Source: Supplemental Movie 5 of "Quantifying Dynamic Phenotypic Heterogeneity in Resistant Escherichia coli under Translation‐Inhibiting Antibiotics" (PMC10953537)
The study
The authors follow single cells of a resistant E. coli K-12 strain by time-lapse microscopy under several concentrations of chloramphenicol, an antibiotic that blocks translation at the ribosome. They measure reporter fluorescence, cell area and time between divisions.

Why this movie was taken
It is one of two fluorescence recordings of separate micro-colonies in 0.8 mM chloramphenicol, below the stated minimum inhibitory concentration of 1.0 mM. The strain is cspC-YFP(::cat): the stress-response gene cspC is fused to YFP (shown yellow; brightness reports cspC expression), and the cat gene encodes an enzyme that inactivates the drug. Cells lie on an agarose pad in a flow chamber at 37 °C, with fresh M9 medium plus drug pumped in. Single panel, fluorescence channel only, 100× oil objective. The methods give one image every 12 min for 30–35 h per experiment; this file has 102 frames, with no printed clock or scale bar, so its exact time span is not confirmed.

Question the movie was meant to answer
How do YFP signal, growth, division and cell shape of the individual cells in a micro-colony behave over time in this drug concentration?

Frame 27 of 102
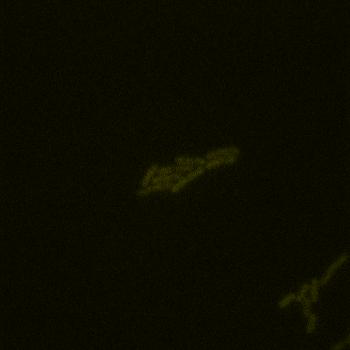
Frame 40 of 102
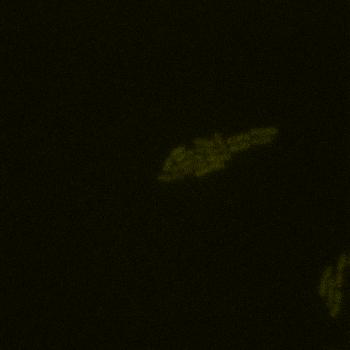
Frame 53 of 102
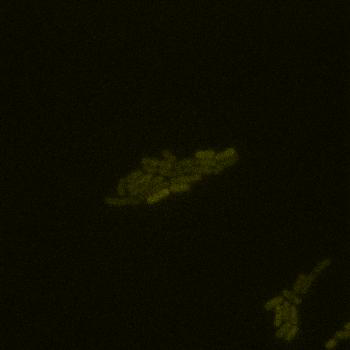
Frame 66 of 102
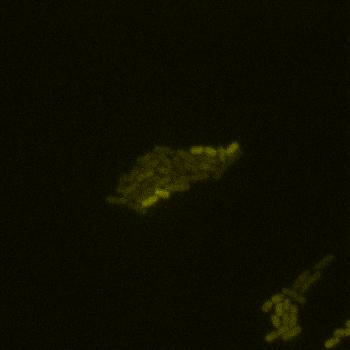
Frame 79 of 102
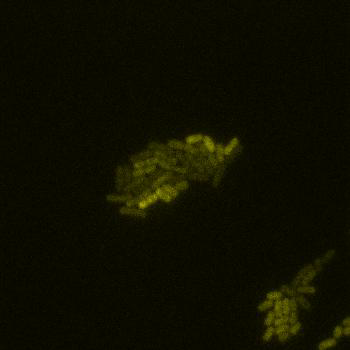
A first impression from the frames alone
Growth slows first without a CspC-YFP rise; the rise comes hours later as a separate phase. Seen: area doubling lengthens from about 4 h to about 6 h (nominal) in frames 27-40, while summed CspC-YFP at most keeps up with area. The signal overtakes area only from about frames 47-53, then far outpaces it (about 60% against 20% in frames 53-66). Inference: if slower growth had simply reduced dilution at constant synthesis, concentration should have climbed at the first slowdown. Synthesis per area therefore probably fell with growth at first and was raised later. The drug is present throughout, so a delay of roughly 9-10 h before the rise is not explained by direct ribosome inhibition alone. A second slow variable seems needed, such as a change in medium, drug or energy supply, cumulative light stress, or a regulatory threshold.

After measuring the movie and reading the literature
Colony slows first, then brightens hours later
In one colony and its small neighbour, drug-resistant bacteria slowed their growth about three and a half hours before their stress-reporter glow began to climb, a late climb the authors already show in single cells, but the order held in only one of the two other movies that could be measured.

Counts first. Growth slowed before CspC-YFP rose in both groups of cells in this movie and in one of two other movies that could be measured. Movie 6, at the same 0.8 mM dose, went the other way: slowdown and rise together near frame 20. The cause could not be tested, since no drug-free movie, constitutive reporter or raw lineage data are available.

After registration, the main patch grows at 0.126-0.156 per nominal hour in frames 17-27 and 0.094-0.108 in frames 27-40, depending on the area measure. The break lies at frame 30. Mean intensity stays flat from frame 20 until 47-48, then climbs. The lag is about 17 frames, or 3.5 h at 12 min per frame; the reader's 9-10 h counts from the start of the file. The neighbour, smaller and often clipped, breaks at 20-21 and 37-38.

The late rise needs more synthesis. Constant synthesis predicts 1.27-1.55 times baseline at frame 80; 1.80-1.86 is seen. It is a ramp on a steady background, not a step, although an edge-sharpness index rises with it.

Two parts of the interpretation are weaker. First, constant synthesis would have lifted a stable protein only 5-18% by frame 47, because dilution acts slowly. The shortfall is 2±2% to 9±2% with a fixed threshold and 13-23% with a local one. A fall in synthesis with growth, ordinary for translation-limited cells, is possible but not secure.

Second, what sets the delay is open. Bright cells first appear in two places, the neighbour's arm stays dim while its cluster brightens, and onset is spread across sectors in movies 6 and 2. These fit the separate dim-to-bright changes the paper reports. Yet in the main patch five of six sectors and the 25th to 90th percentiles turn at frames 47-50, and peak intensities show no firm split into two classes. That speaks against purely independent switching and keeps a shared slow trigger alive, at about 30%. My earlier statement that the colony brightened mainly one cell at a time is withdrawn.

The source paper shows the late rise in Fig. 2B, Fig. 4C and Fig. S1B, and a graded bright tail at 0.8 mM in Fig. S3. It does not, in what I read, give the order of slowdown and rise. PMC12172483 reports the same order in untreated E. coli with a delay near 1 h. What is left is a modest, inconsistently repeated timing.

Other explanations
B. Shared slow variable (drug or medium change, accumulated drug effect, threshold), about 30%. For: near-simultaneous graded onset in the main patch; similar lag of about 17 frames in both groups. Against: neighbour turns 10 frames earlier in the same field, so it would have to be local to each group; movie 6 has no lag; onsets spread in movies 6 and 2. An edge gradient is not excluded.
C. Dilution alone, about 5% for the late rise: too small. For the early phase it is NOT cleanly excluded. A stable protein relaxes over about 7-9 h, so constant synthesis predicts only a 5-18% climb by frame 47; observed about -5 to +4%. Gap 0.019±0.024, 0.038±0.021 and 0.093±0.021 with a6; 0.127±0.024 to 0.234±0.019 with ahm. So 'synthesis fell first' depends on the area measure, and under the narrowest a6 window it is absent.
D. Cumulative imaging light, about 10%. Against: Fig. S1B shows the late second peak in batch-sampled cells; S1A at 0.5 mM stays single-peaked. No drug-free time-lapse exists, so not excluded.
E. Focus or display, about 5% for the rise. Against: steady background, ramp not step, neighbour starting earlier, dim and bright cells in one frame. For: the edge-sharpness index climbs from 0.23 to 0.38 over frames 47-62; bright cells would do this too, but better focus is not fully separable. Summed signal, less focus-dependent, shows the same break.
F. Crowding or overlap as cause of the slowdown: untested.

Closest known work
Nearest: PMC10953537 (opened, the source). Same strain and drug, late dim-to-bright change in single cells and in distributions. Left as new: only the colony-level order, slowdown about 17 frames before the rise, in 2 groups of one movie and 1 of 2 others.
PMC12172483 (opened in passages): E. coli stress reporters, growth changes precede opposite fluorescence changes by about 1 h for PgadX and more weakly for PrecA and a constitutive promoter, before antibiotic. Same order and sign; differs in shorter delay, other reporters, no chloramphenicol.
PMC12606134 (opened in passages): heterogeneous rtc expression under ribosome-targeting drugs; no time order of growth and signal in the passages read.
PMC11835381 (opening of abstract only): growth-rate heterogeneity near the MIC.
The CAT growth-bistability work cited by the source (ref. 6) was not found by my searches and not read.

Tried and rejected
Nearest-centroid tracking lost frames 35, 40, 49, 102; replaced by registration. Otsu area drops dim cells. Two scripts failed partway and were rerun. Movie 4 quantification rejected as noise. 'Mainly one-by-one switching' withdrawn after checks. The test of dim pixels over 8 px from bright ones found no rise but selects for dimness, so it is not used. Blob counts (13-29 peaks) merge touching cells and are not cell counts. Lineage tracking not attempted; whether brightening lineages slow first is untested.

